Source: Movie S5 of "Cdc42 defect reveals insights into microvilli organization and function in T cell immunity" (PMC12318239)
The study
The authors delete or inhibit Cdc42, a small Rho-family GTPase, in mouse T cells and examine surface microvilli, antigen recognition, adhesion and migration. CASIN is a selective Cdc42 inhibitor.

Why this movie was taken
It is the inhibitor counterpart, in peripheral CD4+ T cells, of an in vivo experiment with Cdc42-knockout thymocytes. OTII CD4+ T cells (specific for the OVA323-339 peptide), untreated or pretreated with CASIN (10 µM, 2 h in the methods), were dye-labelled and injected intravenously into a wild-type mouse that had received peptide-pulsed dendritic cells 24 h earlier. The popliteal lymph node was imaged by two-photon microscopy. Single panel. On-screen labels: red, NT (untreated cells, CMRA); green, Casin (treated cells, CMFDA); blue, vessel (intravenous Dextran-Cascade Blue, used to show high endothelial venules). The caption's wording on which dye marks which group is ambiguous; the on-screen labels are followed here. No dendritic cell colour is labelled. Printed clock 0 to 2973 s; about 101 distinct frames, so roughly 30 s apart if evenly spaced. Scale bar 20 µm.

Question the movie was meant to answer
How do untreated and CASIN-treated T cells behave over time relative to the vessels in the lymph node?

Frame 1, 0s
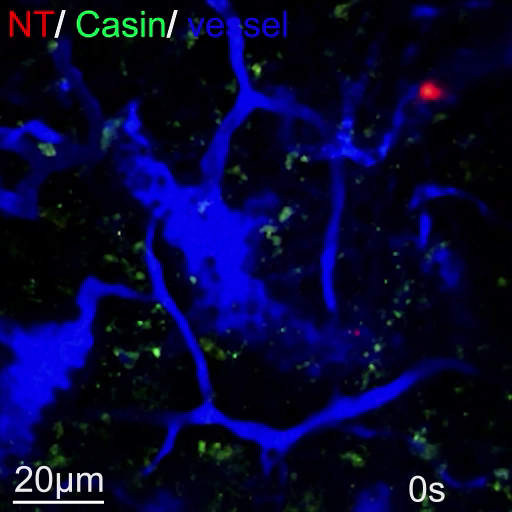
This is the blood-to-tissue gateway of a lymph node. Dextran fills thin capillaries and two broader vessels, one central and one at the edge. Their scalloped margins fit the plump endothelium of high endothelial venules (HEVs), though no HEV marker is shown. Dark round gaps in the central lumen are probably unlabelled blood cells or bulging endothelial cells that exclude the dye.

In HEVs generally, naive T cells tether and roll through L-selectin. CCR7 signalling then activates LFA-1, and the cells arrest, crawl, cross the wall and migrate through the parenchyma, pausing on dendritic cells that present their peptide. Cdc42 helps organise actin and polarity, and the authors link it to microvilli, so blocking it could affect any of these steps. The dendritic cells here are unlabelled, so antigen contacts cannot be seen.

At the start, one untreated T cell is obvious: compact, about 5 µm across, and outside the large venules near the end of a fine capillary. Whether it is inside or outside that capillary is unclear. Most signal in the CASIN channel comes from small, irregular specks and clumps scattered through the tissue, and many are probably autofluorescent stromal or phagocytic cells or debris. I would not count them as treated T cells without seeing cell-like shape or movement. A single frame says nothing yet about motility.

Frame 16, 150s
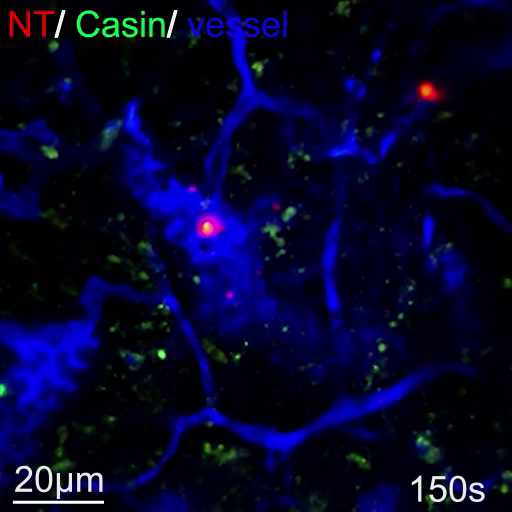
An untreated T cell has entered the view and stopped in the central presumed HEV. It was absent at 20 s, lay near the mouth of a joining branch at 50 s, and by 150 s had shifted only about 2 µm beyond tissue drift. Blood flow would sweep a free cell away within a frame, so it is probably held on the endothelium, in other systems by chemokine-activated LFA-1 binding ICAM-1. The bond itself is not visible, nor is any wall crossing. A second, dimmer untreated body lay in the branch mouth at 50 s and was gone by 80 s, so not every untreated arrival is held. The untreated cell by the capillary also stays put.

A compact CASIN-labelled body beside the far end of this vessel shows at 80 s but not at 50 or 100 s, and another appears at the edge venule at 150 s. Brief contact fits weaker adhesion, but so does passage through the focal plane, and one event proves little. The irregular specks mostly stay fixed, supporting autofluorescence or debris. CASIN-channel signal in the untreated cells' cores is probably bleed-through.

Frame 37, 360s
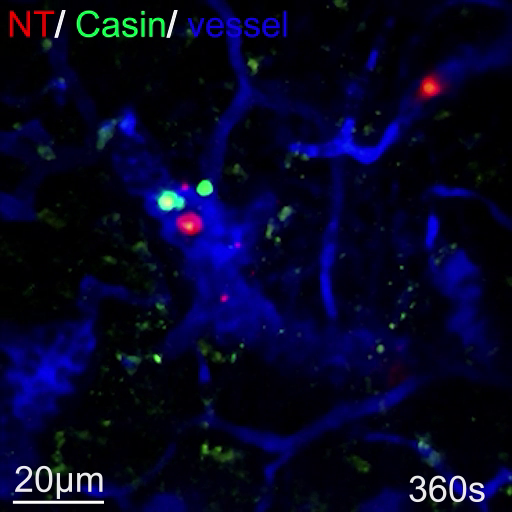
CASIN-labelled cells now pass through the presumed HEV while the untreated cell stays held in it. At 180 s a row of round, cell-sized CASIN-labelled bodies lies against the arrested cell. It is gone by 220 s, when a thin streak and a diffuse patch in the same channel appear elsewhere, probably fast cells distorted by scanning. The row may be several cells, or one rolling cell caught repeatedly during a stack. By 360 s new CASIN-labelled bodies sit near the branch mouth, and whether they stay is unknown. The body at the edge venule held its place from 150 to 180 s but was gone by 220 s, so at least one treated cell could pause.

The untreated cell moves about 4 µm beyond tissue drift, roughly 1 µm/min toward one side of the vessel, consistent with firm adhesion and slow crawling on endothelium. Probably blocking Cdc42 impairs the step from rolling to stable arrest, but few cells are seen and none visibly crosses the wall.

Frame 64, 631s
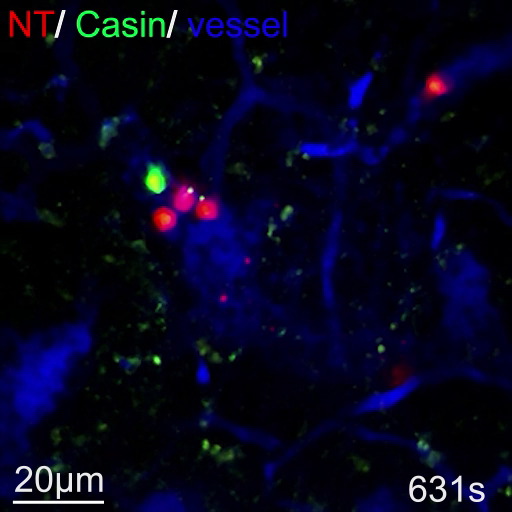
The presumed HEV is capturing more untreated cells, but it now also holds a CASIN-treated one. Of the treated bodies present at 360 s, the one at the branch mouth is gone by 400 s, while a neighbour stays beside the first untreated cell through 631 s. This weakens my earlier suggestion that Cdc42 inhibition blocks stable arrest: at least one treated cell can arrest for over four minutes.

Both cells creep about 6 µm, slightly over 1 µm/min, probably crawling on endothelium. The untreated cell goes from deep inside the dextran column to about 2 µm from its edge, while the treated one moves along the vessel. They overlap less with dextran by the end, which could mean wall crossing has begun, but local dextran also fades, so exit is unproven.

At 541 s an untreated cell, elongated to fit the narrow joining branch, appears with a faint tail reaching toward the HEV. Two untreated cells lie at the mouth by 581 s, only one at 601 s, and two again at 631 s, rounded and separate, so one may have shifted or been replaced. The branch probably feeds this venule, where wider calibre and adhesive endothelium favour capture.

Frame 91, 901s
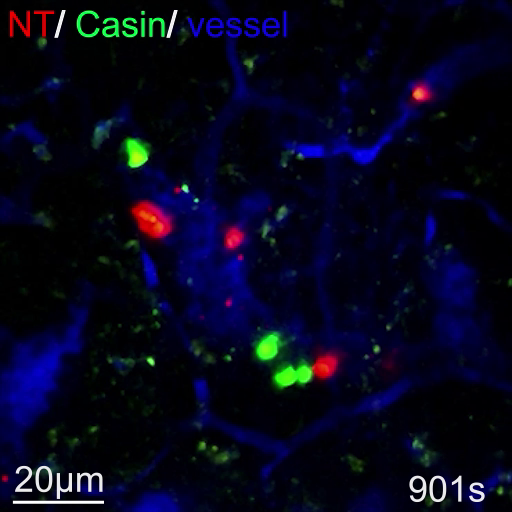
Both groups are now being captured in the presumed HEV, so Cdc42 inhibition clearly does not abolish arrest. From 691 to 811 s, however, treated bodies come and go: two mid-vessel, then two at the branch mouth, then a chain there with another below it, each lost by the next sample. This fits rolling or brief tethering. An untreated body mid-vessel at 761 s also vanishes, so passing is not peculiar to CASIN.

Some of these arrivals are kept. From 721 s, treated cells collect at the end opposite the branch mouth. Two settle there by 761 s, an untreated cell joins by 811 s and a third treated cell by 861 s, and all four remain at 901 s. A treated cell seen mid-vessel at 811 s may be that third arrival.

Upstream, one untreated cell crawls about 10 µm along the vessel, mostly before 761 s, then slows. The first treated cell moves roughly 7 µm the other way, toward the edge of the dextran column. Two other untreated cells draw into one elongated, two-cored body at the vessel margin and lose their dextran overlap, although dextran stays bright on their lumen side. They have reached the edge of the lumen and may be entering the wall, but completed exit is not resolved.

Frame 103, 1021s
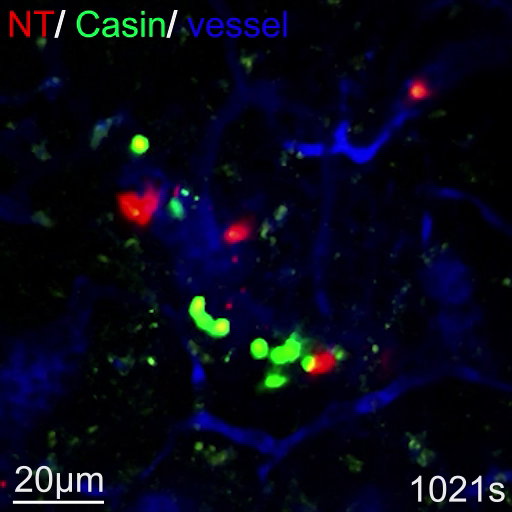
The presumed HEV gains a sudden burst of CASIN-treated cells. The four cells at its downstream end stay together through 1001 s, shifting only a few micrometres, so treated cells can arrest for minutes. By 1021 s, within one sample of about 30 s, two joined, cell-sized treated bodies and at least one more appear along the margin, and a smaller body upstream. They could be several cells delivered together, or fewer rolling cells caught repeatedly; whether they hold is unknown. One treated cell overlaps its untreated neighbour from 1001 s, through contact or stacking in depth.

The untreated pair creeps about 3 µm and gains a lumen-side lobe, perhaps a protrusion or a third cell. Another untreated cell elongates in place, probably polarising to crawl. The earliest treated cell rounds up with little displacement.

Dextran dims in the edge venule while a nearby capillary brightens, suggesting a focal or depth shift. It still fills the lumen beside the untreated pair, several times brighter than over the pair itself, and is almost absent on the tissue side. The pair therefore lies at the rim of the lumen, on or in the wall, although overlap alone cannot show that a cell has crossed.

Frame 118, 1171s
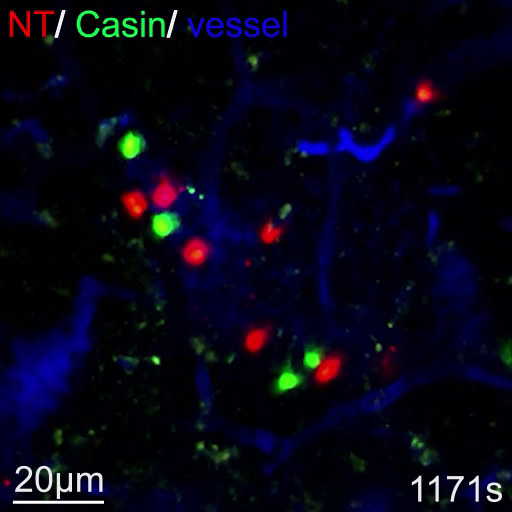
The presumed HEV now retains more untreated cells, while most of the CASIN-treated burst passes through. By 1071 s the joined treated bodies and their lone neighbour are gone, which fits rolling or brief tethering. Two untreated cells appear near the branch mouth at 1071 s. An untreated cell, possibly one of these, is held mid-vessel from 1101 s and creeps about 2 µm/min, and another holds downstream from 1121 s.

Downstream, one of the three long-held treated cells is lost between 1101 and 1121 s as a diffuse treated signal appears farther along. It may have detached, though a focal shift around then could also hide it. The other two stay, and a new treated cell sits near the branch mouth at 1171 s. CASIN may therefore shorten arrest without abolishing it.

The lumen-side lobe now resolves as a separate untreated cell. The mid-vessel crawler moves about 6 µm outward and indents against an autofluorescent clump, possibly reaching the wall or perivascular tissue. Its exit remains unproven.

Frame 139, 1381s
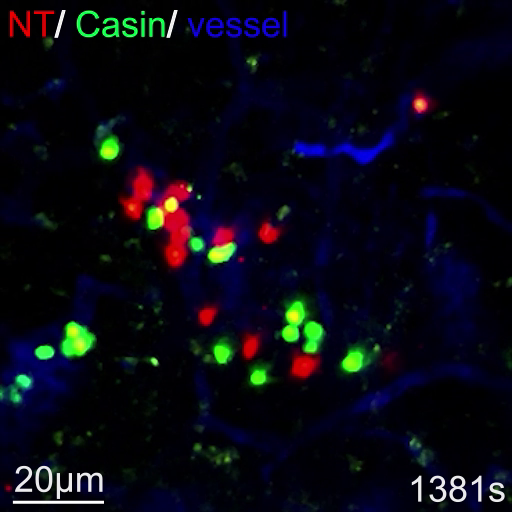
The presumed HEV now accumulates both groups, and CASIN-treated cells hold better here than in the earlier burst. One treated cell appears beside the upstream untreated cells by 1201 s. What is probably the same cell then moves gradually about 8 µm downstream by 1381 s, near 2.5 µm/min, which is crawling rather than rolling. Downstream, a treated cell that arrives by 1241 s stays, as do two more from 1321 s, one of them beyond the untreated cell at the far end. A longer-held neighbour creeps about 7 µm. This weakens my suggestion that CASIN shortens arrest: some treated cells crawl at least as fast as nearby untreated ones, which shift about 2-5 µm. Capture is still selective, since another treated body mid-vessel at 1241 s is gone by 1281 s.

Upstream, untreated cells gather into a crowded group, mostly after 1311 s, probably by new arrivals slowing at a shared adhesive stretch. The outward crawler stalls beside its clump, so exit remains unproven.

Between 1341 and 1381 s, several treated bodies appear in the edge venule. They may be a joint delivery or fast cells caught repeatedly.

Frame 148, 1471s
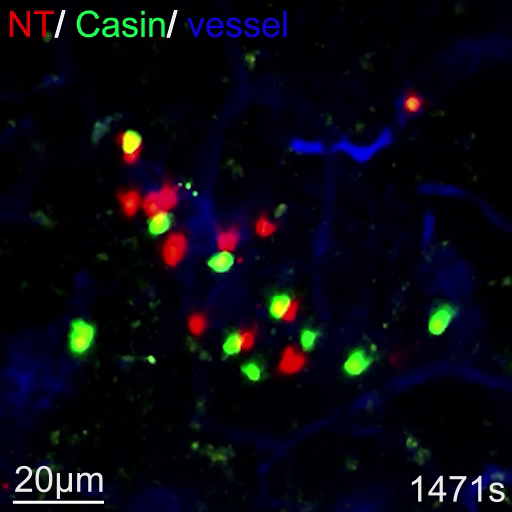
The presumed HEVs have sorted the latest delivery, letting most CASIN-treated bodies go and keeping a few. By 1411 s the trail in the edge venule is gone, and the lobed group at its margin shrinks to one body, perhaps two cells, that stays through 1471 s. Downstream in the central vessel, two of four treated bodies vanish at the same step, and an untreated cell settles there. The joint loss fits a passing pulse, or rolling cells caught repeatedly. A new treated cell also holds near the dextran-filled patch on the far side.

The retained cells crawl. Upstream, a treated cell advances about 6 µm beyond tissue drift while an untreated one moves about 6 µm to meet it, so they overlap by 1471 s, both near 4 µm/min. Such fast movement in both groups argues against CASIN broadly blocking motility. The untreated crowd loosens and a gap opens within it, while another treated cell comes to overlap its untreated neighbour. These overlaps probably reflect shared adhesive wall or stacking in depth, and no exit is resolved.

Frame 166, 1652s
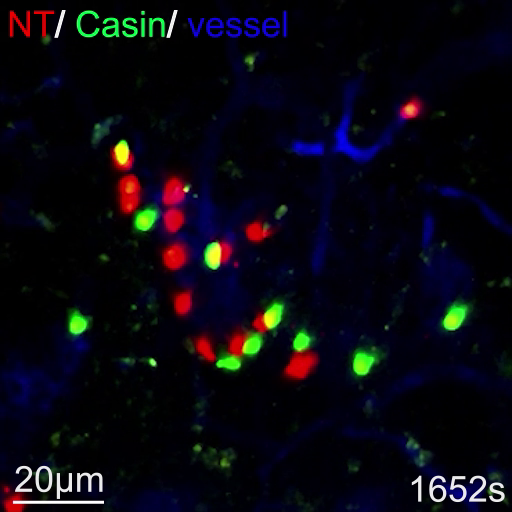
The cells held in the presumed HEV are now redistributing by crawling, spreading into a nearly single-file outline of the vessel. Most of the row lies within about 2 µm of the edge of the dextran column seen at the start, with dextran on its lumen side and little beyond. Its cells are therefore at the vessel wall rather than drifting in blood, probably on the endothelium, within it or just beneath. In other popliteal nodes T cells cross the endothelium and crawl beneath it at about 5 µm/min before leaving (PMC9715433); which side these cells are on is not resolved.

One untreated cell separates from an upstream neighbour by 1562 s and crawls about 6 µm downstream by 1652 s, near 4 µm/min. Another slides past its treated partner, ending on the opposite side. Treated cells also shift, elongate and change orientation, but mostly move only 2-4 µm where they can be followed; two merge and separate, so their identities are uncertain. This tempers my emphasis on equal speeds.

Arrivals remain brief in both groups. A treated cell shows from 1532 s in a thin capillary path about 10 µm outside the HEV and is lost by 1592 s, while an untreated one near the branch mouth shows only at 1562 s. The edge venule's treated body shrinks abruptly by 1532 s, probably as one of two cells detaches. The outward crawler draws back about 2 µm from its clump. A capillary side branch fills with dextran by 1532 s, through renewed flow or a depth shift.

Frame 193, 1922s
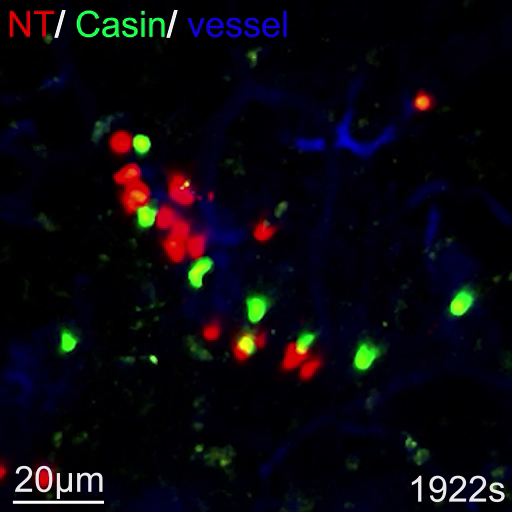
The untreated T cells in the presumed HEV gather into a tight upstream cluster by crawling. One elongates, passes its treated partner and moves about 6 µm to join them between 1702 and 1782 s, over 4 µm/min. Another, probably the cell that crawled downstream earlier, reverses and joins from below. In other systems T cells can crawl against flow on ICAM-1, but flow direction here is inferred and shared chemokine is another possible cause.

CASIN-treated cells also crawl. The treated partner moves about 3 µm one way, then turns back about 5 µm toward the cluster and bends, so it can still reorient. A downstream treated cell moves roughly 6 µm outward by 1742 s, as fast as untreated crawlers, then dims by 1832 s and is lost by 1922 s. It may have crossed the wall or simply left the imaged depth.

The uppermost treated-untreated pair separates, so that overlap was no lasting bond. In the edge venule, a lobed treated group at 1782 s leaves one body by 1832 s, another brief delivery or repeated catch.

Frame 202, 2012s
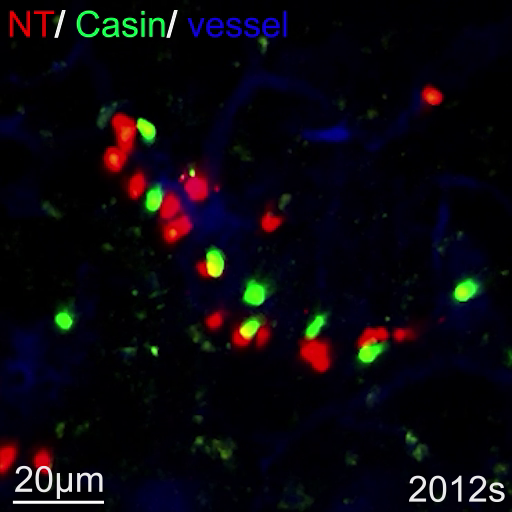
The untreated cluster in the presumed HEV loosens again as its cells keep crawling, so it was probably a temporary pile-up, not a stable aggregate. One untreated cell peels off by 1952 s and appears to slip past the bent treated cell, ending partly under its opposite side by 2012 s. That is about 7 µm beyond tissue drift, or 4-5 µm/min. The treated cell shortens, rounds up and shifts only about 3 µm. Farther upstream, untreated cells stretch into a two-cored body at 1952 s, then spread apart by 1982 s, with one rejoining the uppermost pair.

Downstream, an untreated group and a trailing body appear beside a held treated cell by 2012 s, having been absent one sample, about 30 s, earlier. This resembles the earlier treated rows, so abrupt arrivals or repeated catches of a rolling cell are not peculiar to CASIN. A capillary's dextran pattern changes at the same step, so a depth shift could also have revealed them. Most treated cells remain held, some elongating or reorienting, and no exit is resolved.

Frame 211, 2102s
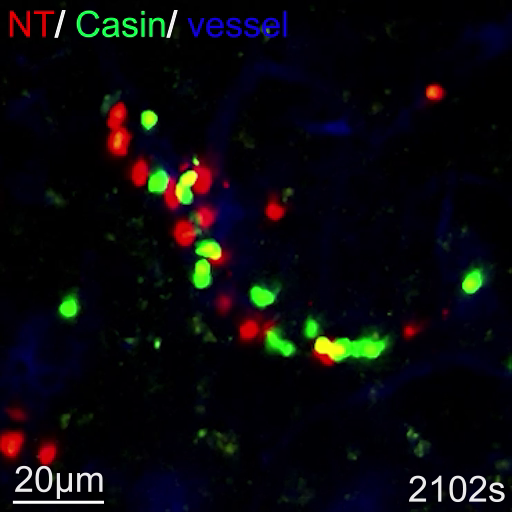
The presumed HEV receives another sharp pulse of CASIN-treated cells, after letting most of the untreated arrivals go. The untreated group beside the downstream treated cell is gone by 2042 s, while its trailing neighbour stays through 2102 s. Neighbouring held cells persist too, favouring a brief catch over a depth shift. Between samples at 2072 and 2102 s, several treated bodies appear at both ends of the vessel, including a chain downstream that engulfs the long-held treated cell there. They may be cells delivered together or fewer rolling cells caught repeatedly, so arrest cannot yet be judged.

Long-held cells keep crawling. A treated cell leaves its untreated partners, blurs by 2072 s and is probably the lobed body about 7 µm away at 2102 s. It covers similar distances in the two intervals, roughly 7 µm/min, though the lobed body may include a second cell. If it is the same cell, Cdc42 inhibition did not prevent rapid displacement. A lobed untreated body upstream splits into two cells, one shifting toward the lumen. The uppermost treated-untreated pair touches, then separates by 2072 s, again suggesting only passing contact.

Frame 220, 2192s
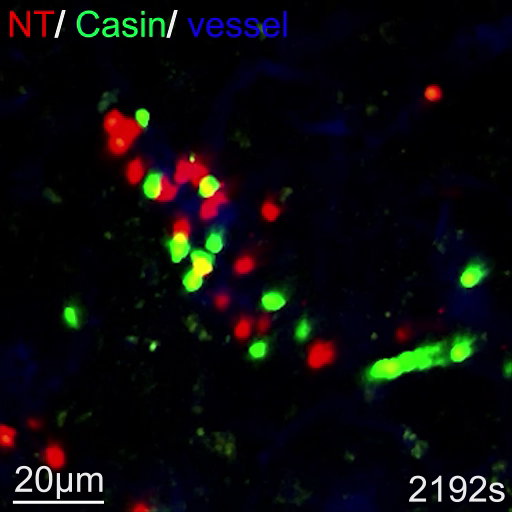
The latest pulse of CASIN-treated cells is being sorted, with part of it moving farther along the presumed HEV and part staying. By 2132 s the downstream chain has left its untreated neighbour, which holds its place, and a treated row lies about 5-10 µm beyond it. That row is two bodies at 2162 s and a longer chain, farther on, by 2192 s. The same cells may be advancing in stop-and-go fashion, or successive arrivals may be replacing them; the steady direction supports the flow I inferred.

Mid-vessel, two more treated cells appear by 2132 s, one overlapping an untreated cell, and both remain at 2192 s, so treated cells still arrest for at least a minute. Elsewhere, lobed treated groups each shrink to one body, probably as companions detach.

An untreated cell emerges from beside a treated one and crawls about 5 µm toward the lumen side, elongating on the way. Upstream, a third untreated cell joins a pair by 2192 s. No exit is resolved.

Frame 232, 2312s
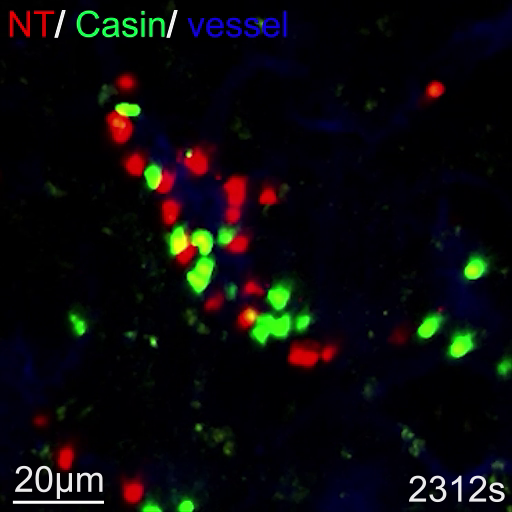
The downstream pulse of CASIN-treated cells has cleared, taking an arrested cell with it but leaving others behind. The long chain breaks up by 2222 s. The treated cell that had held at its near end since about 1350 s is then missing, while the untreated cell beside it stays. It had been stationary for at least twelve minutes, so it may have been dislodged or carried on with the pulse, although identity inside the chain is uncertain. A shorter chain lies farther on by 2252 s, and by 2292 s two separate treated bodies remain near the far-side dextran patch, holding through 2312 s. This fits rolling cells and successive arrivals, of which a few arrest.

Several cells held in the presumed HEV crawl toward the branch mouth, against the flow I inferred. One untreated cell stretches into a thin strand beside a treated cell, then rounds up about 7 µm upstream by 2292 s, perhaps after squeezing along a crowded wall. Another moves about 4 µm, and a downstream treated cell about 3 µm. At the top, an untreated cell leaves its cluster.

One treated cell leaves its untreated partner, shifts about 5 µm across the vessel and back, then is lost after 2292 s. A new treated body joins the downstream group by 2312 s. It may be the same cell recaptured, and no exit is resolved.

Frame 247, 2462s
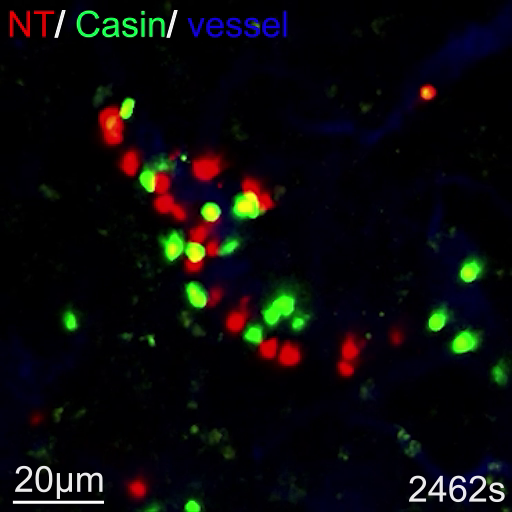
The presumed HEV receives another pulse of CASIN-treated cells and again keeps a few. Several treated bodies lie near the branch mouth at 2342 s, and the upper ones are gone by 2382 s. By then two treated cells lie together mid-vessel, and both hold through 2462 s. One stays put while the other crawls about 5 µm to overlap untreated cells at the margin, near 4 µm/min. Treated cells also persist downstream and at the far-side dextran patch, so the previous pulse left lasting arrests. Just short of that patch, a treated row shows only at 2382 s while resident cells remain, fitting a passing delivery or repeated catches.

Untreated cells also crawl. One leaves its downstream partner by about 5 µm and becomes two-cored, and the cell that left the top cluster rejoins it. Far from this HEV, another elongates, travels about 9 µm, dims and is lost after 2412 s. It probably left the imaged depth; wall crossing is not resolved.

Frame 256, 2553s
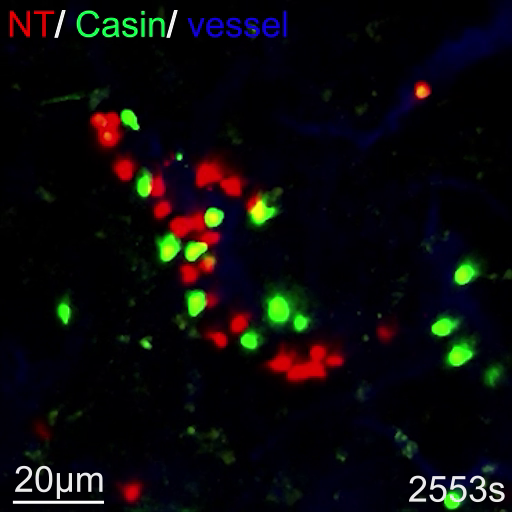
Untreated T cells held along the presumed HEV draw together by crawling. Downstream, two pairs converge from opposite sides, mostly after 2503 s, and form one cluster by 2553 s, each cell shifting roughly 3-6 µm beyond drift. Opposing paths fit active crawling, perhaps toward a shared adhesive or chemokine-rich patch, better than transport by blood. Beside them, an untreated body elongates by 2523 s and resolves into two separate cells.

Many CASIN-treated cells stay arrested, including three around the far-side dextran patch, where almost no untreated cells are held, and one at the edge venule. Others are less stable: a treated cell beside the upstream wall shows only at 2492-2503 s. Another, mid-vessel, is lost by 2523 s as a dimmer body appears nearby, perhaps the same cell changing depth. Two lobed treated groups become single bodies, through detachment or overlap in depth. No exit is resolved.

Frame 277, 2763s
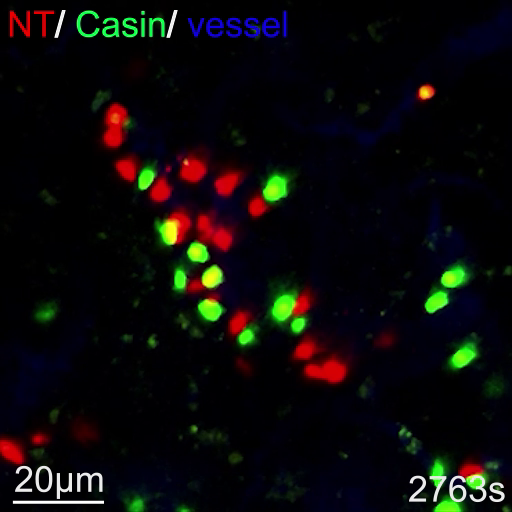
The presumed HEV receives no obvious new pulse in these samples, so change comes mainly from held cells crawling, in both groups. The downstream untreated cluster loosens, and one member elongates by 2623 s, passes between two nearly stationary treated cells and ends about 9 µm away, near 4 µm/min. Another untreated cell leaves the upstream margin and shifts about 6 µm toward the mid-vessel group.

CASIN-treated cells also polarise and move. One stretches beside the upstream margin, slides off its untreated partner and rounds up about 6 µm away, mostly after 2663 s, ending just outside the lumen outline seen at the start. The dim mid-vessel body brightens and crosses past an untreated neighbour, supporting a treated cell that changed depth. A round treated cell disappears by 2723 s as another appears about 12 µm downstream and holds; it may have detached and re-arrested, or been replaced. At the far-side dextran patch, two treated cells draw together. At the edge venule, the treated cell held there shifts a few micrometres and dims from about 2733 s, so it is leaving the wall or the imaged depth.

At the top, an untreated cell moves outward and dims, and its treated neighbour also fades. Both may be entering deeper tissue, but dextran also dims, so exit remains unresolved.

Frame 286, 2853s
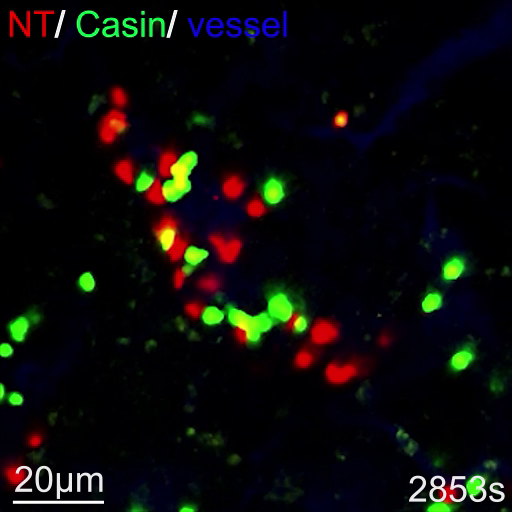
Another pulse of CASIN-treated cells enters the presumed HEV, together with bodies in and around the edge venule. Both appear between samples at 2823 and 2853 s: lobed chains lie at both ends of the HEV, and four or five separate bodies lie by the edge venule, one on the thin capillary that joins it. Simultaneous arrival suggests a shared surge of cells or flow, though rolling cells may be caught repeatedly and none can yet be called arrested. A new untreated cell appears downstream, while one long-held treated cell can no longer be told apart from the chain.

Before this, held cells crawl and change partners in both groups: a treated cell moves about 5 µm upstream as an untreated one slips into its place.

The untreated cell by the fine capillary shifts about 20 µm between samples at 2793 and 2823 s, at least 40 µm/min and far faster than the crawling seen here. It stops by the foot of the capillary's side branch. A second untreated body shows inside the capillary at 2823 s only. The first cell was probably lodged in this capillary and carried by flow, perhaps with the passing cell's push. The dim outward cell at the top returns about 7 µm and brightens, weakening my suggestion that it was entering deeper tissue.

